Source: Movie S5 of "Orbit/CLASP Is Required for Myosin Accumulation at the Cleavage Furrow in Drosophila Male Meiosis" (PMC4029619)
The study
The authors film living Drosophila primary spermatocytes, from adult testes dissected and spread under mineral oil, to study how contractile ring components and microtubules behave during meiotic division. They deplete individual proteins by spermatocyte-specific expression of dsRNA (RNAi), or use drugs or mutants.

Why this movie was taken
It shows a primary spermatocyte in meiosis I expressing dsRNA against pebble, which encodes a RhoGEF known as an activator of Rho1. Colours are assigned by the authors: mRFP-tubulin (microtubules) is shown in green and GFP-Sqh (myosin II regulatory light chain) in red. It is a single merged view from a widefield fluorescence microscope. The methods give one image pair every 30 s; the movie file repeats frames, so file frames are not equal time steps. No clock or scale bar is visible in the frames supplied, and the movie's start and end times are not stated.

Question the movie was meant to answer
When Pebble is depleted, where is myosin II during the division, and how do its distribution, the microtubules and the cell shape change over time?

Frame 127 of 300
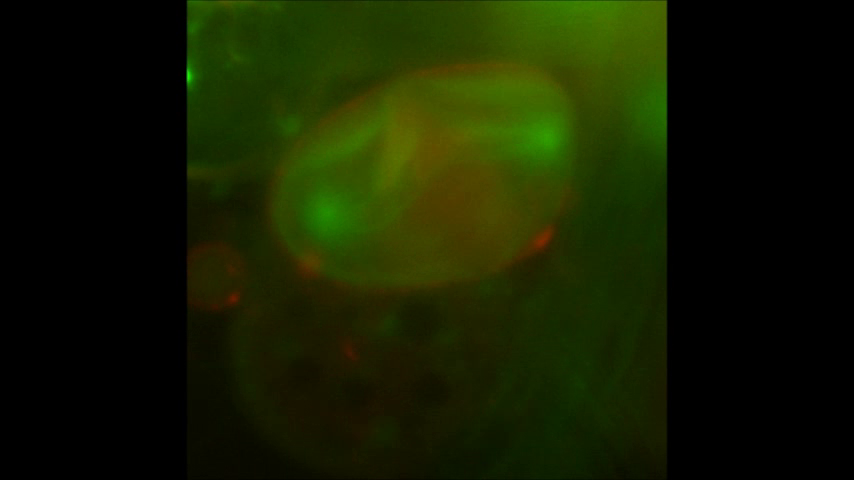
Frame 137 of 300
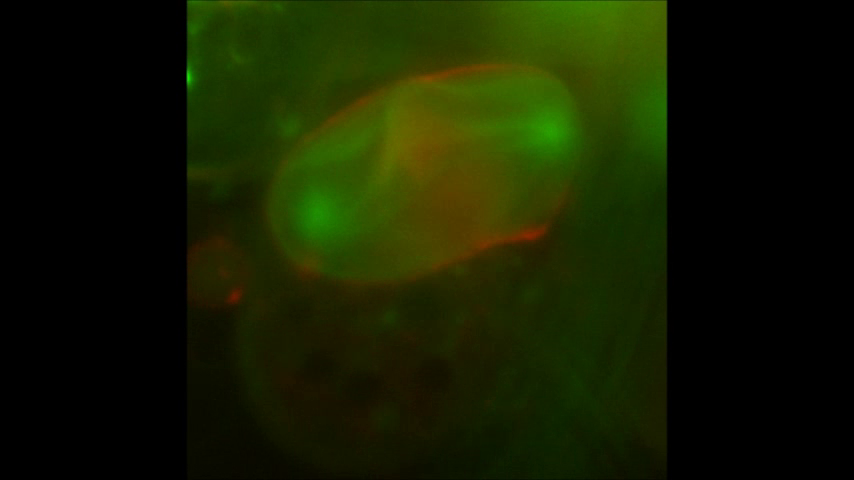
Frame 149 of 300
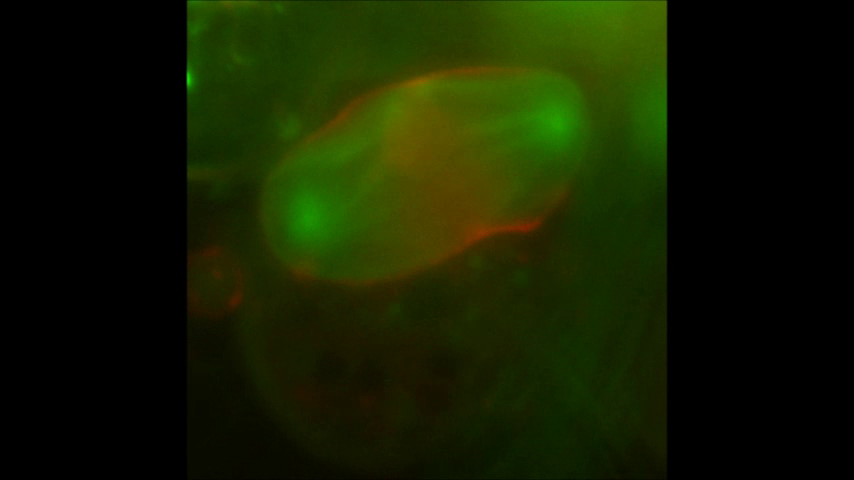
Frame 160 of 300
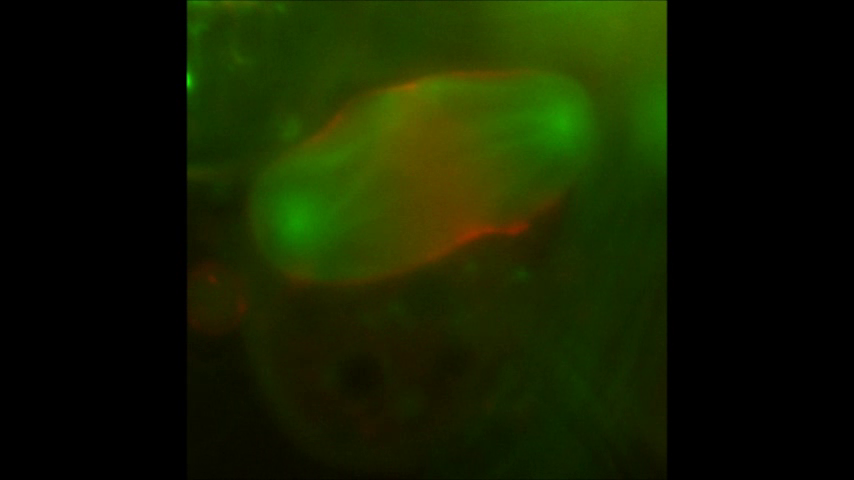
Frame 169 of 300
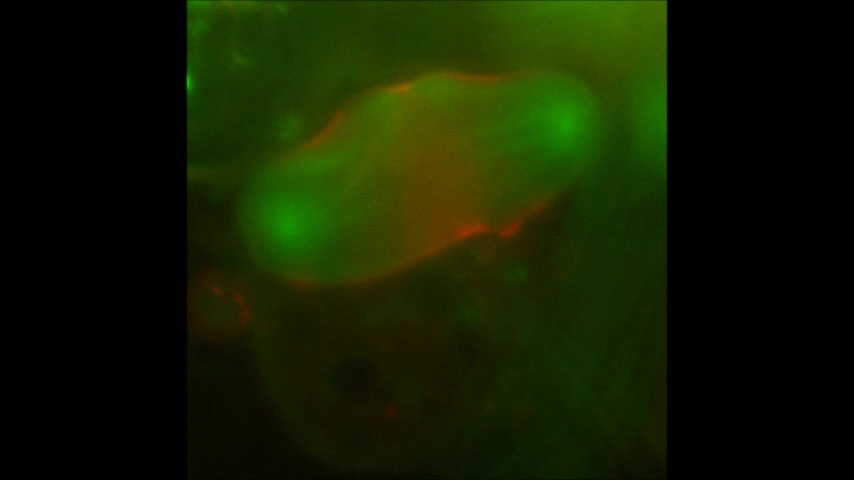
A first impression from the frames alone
The microtubule-contacted cortical site becomes the only furrow that ingresses deeply. Seen: before cortical myosin appears, spindle bundles swing toward one flank (110-135). A small tubulin focus with Sqh forms at the cortex where they meet (about 149-160). A Sqh spot in the same place brightens (195) and becomes the ingressing wedge (217-245). A faint tubulin streak along the cortex still runs toward it from one aster around 205-217, and few bundles reach the opposite flank in this plane. Known: in normal spermatocytes peripheral microtubules reach the equatorial cortex and help specify the furrow. Inference: when Pebble is low, only cortex with dense microtubule contact may pass the threshold for stable myosin accumulation, so spindle asymmetry becomes furrow asymmetry. The contact site did not dip at first, so contact may mark the site well before force builds there.

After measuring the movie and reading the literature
Lopsided furrow on the microtubule-rich side
In the one Pebble-depleted fly sperm-forming cell that could be measured, the side with dense microtubules cut in deepest, but the side with fewer visible microtubules gathered myosin at about the same time and dented first, so dense contact was not needed for myosin to gather there; why the furrow became lopsided was not tested.

The decisive tests could not be run. Whether the bundle-rich flank is the one that ingresses needs many cells and z-stacks; only one Pebble-depleted cell here carries tubulin and myosin, in one plane. Cause is therefore untested.

A dividing fly spermatocyte sends peripheral microtubules to its equator, and a myosin ring forms where they touch. The first reader proposed that when Pebble is scarce only the densely touched side can build stable myosin.

The description holds in this one cell. Bundles bend to the upper-left flank and meet at its cortex before furrowing. In coordinates fixed to the asters, tubulin above background under that cortex is about 37 grey levels against 16 opposite at frames 150-169. The myosin focus there is followed without a break from frame 150 into the wedge at 247. That flank deepens from 8 pixels at 188 to 63 at 247; the other never passes about 26.

The other flank speaks against the explanation. Myosin appears there in the same image, slightly weaker at 140 (110 against 119), then equal or brighter at 150-188 (164 against 151 at 188). It dents first, 19 pixels against 6 at 179. The authors mark foci on both flanks of this cell and count rings in 31 of 31 depleted cells, later lost in 31 of 31.

Some measurements favour a weaker version. The upper focus leads from 198 and saturates. The lower focus fades at about 217-227, its mean falling from 120 to 80; the strong lower signal at the end lies mostly on other cortex, so it is not retention. The lower flank still has some tubulin, so a low threshold is not excluded. Dense bundles may thus strengthen or maintain a focus without being needed to place it. Equally, the lower flank may be held by its neighbour, or a tilted ring may be cut unequally.

My reading, about 60 percent: both flanks belong to one ring that closes eccentrically for an unknown reason.

Other movies do not test this. A control cell has foci on both flanks. One Pebble-depleted cell with labelled Orbit looks one-sided but lacks myosin and tubulin labels. Another has bundles on both flanks and little furrow, so bundles do not guarantee ingression.

The nearest opened paper is the source itself, which already reports contact before myosin. What remains is one uneven example. Next step: score both flanks in z-stacks of many depleted cells.

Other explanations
1. First reader's strong form: only densely contacted cortex passes the threshold for myosin to accumulate. For: same-site continuity and tubulin excess on the ingressing flank. Against: equal early Sqh and earlier dent on the other flank, 1 of 1 cell. About 0.1.
2. Weaker form: dense bundles boost or maintain the focus after both sides are placed. For: upper Sqh overtakes at 198-217 after contact at 140-160, and the lower focus fades at about 217-227. Against: tubulin at the upper site was already falling (103 to 78) as myosin rose; n=1; the other Pebble RNAi cell in Fig. S3B has bundles on both flanks and little furrow. About 0.35. Not tested.
3. Mechanical: the lower flank is pressed or tethered to the adjacent cell, or carries the pre-existing Sqh patch. For: contact visible throughout. Against: the upper flank also has a neighbour; no perturbation. About 0.3.
4. Tilt or focus: the plane cuts a tilted ring. For: widefield, diffuse interior band, double lower edge at 217-245. Against: the cleft also shows in the tubulin outline. About 0.25 as a contributor.
5. Drift, bleaching or repeated frames: rejected, because flanks are compared within one image in cell coordinates.

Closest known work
Nearest opened paper: PMC4029619 (the source; passages and figures). Same: peripheral contact precedes equatorial myosin, and the ring fails later when Pebble is low. Left as new: only the flank-by-flank comparison in this one cell, with deep one-sided ingression.
PMC6398982 (opened, searched for asymmetry words only; main result from its abstract): microtubule tips touching cortex recruit Pebble and enrich myosin light chain in Drosophila cells; no flank comparison found by those words; not Pebble-depleted in what I read.
PMC5177604 (abstract only, not opened): local ECT2 targeting gives unilateral furrowing.
PMC12013513 (abstract only, not opened): unilateral ring ingression in the C. elegans zygote, anillin.
PMC5715026 (abstract only, not opened): IFT proteins and symmetric furrow ingression.
PMC9016623 and PMC7349700 (abstracts only, not opened): unilateral furrows in multinucleate Dictyostelium.
From memory, untested: displaced spindles furrow first on the nearer side.

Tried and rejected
Drift: removed by aster-axis coordinates. Different cortex for the wedge: rejected by the continuous track. Repeated frames: about 31 distinct images, one used per hold. Illumination haze: background-subtracted tubulin still favours the upper flank, about 37 versus 16, but out-of-plane bundles cannot be excluded. My earlier claim that the lower flank kept its myosin longest is withdrawn: its focus fades at about 217-227 and later signal lies on other cortex. Contours before frame 111 discarded. S4, S7 and S1 viewed but not scored.

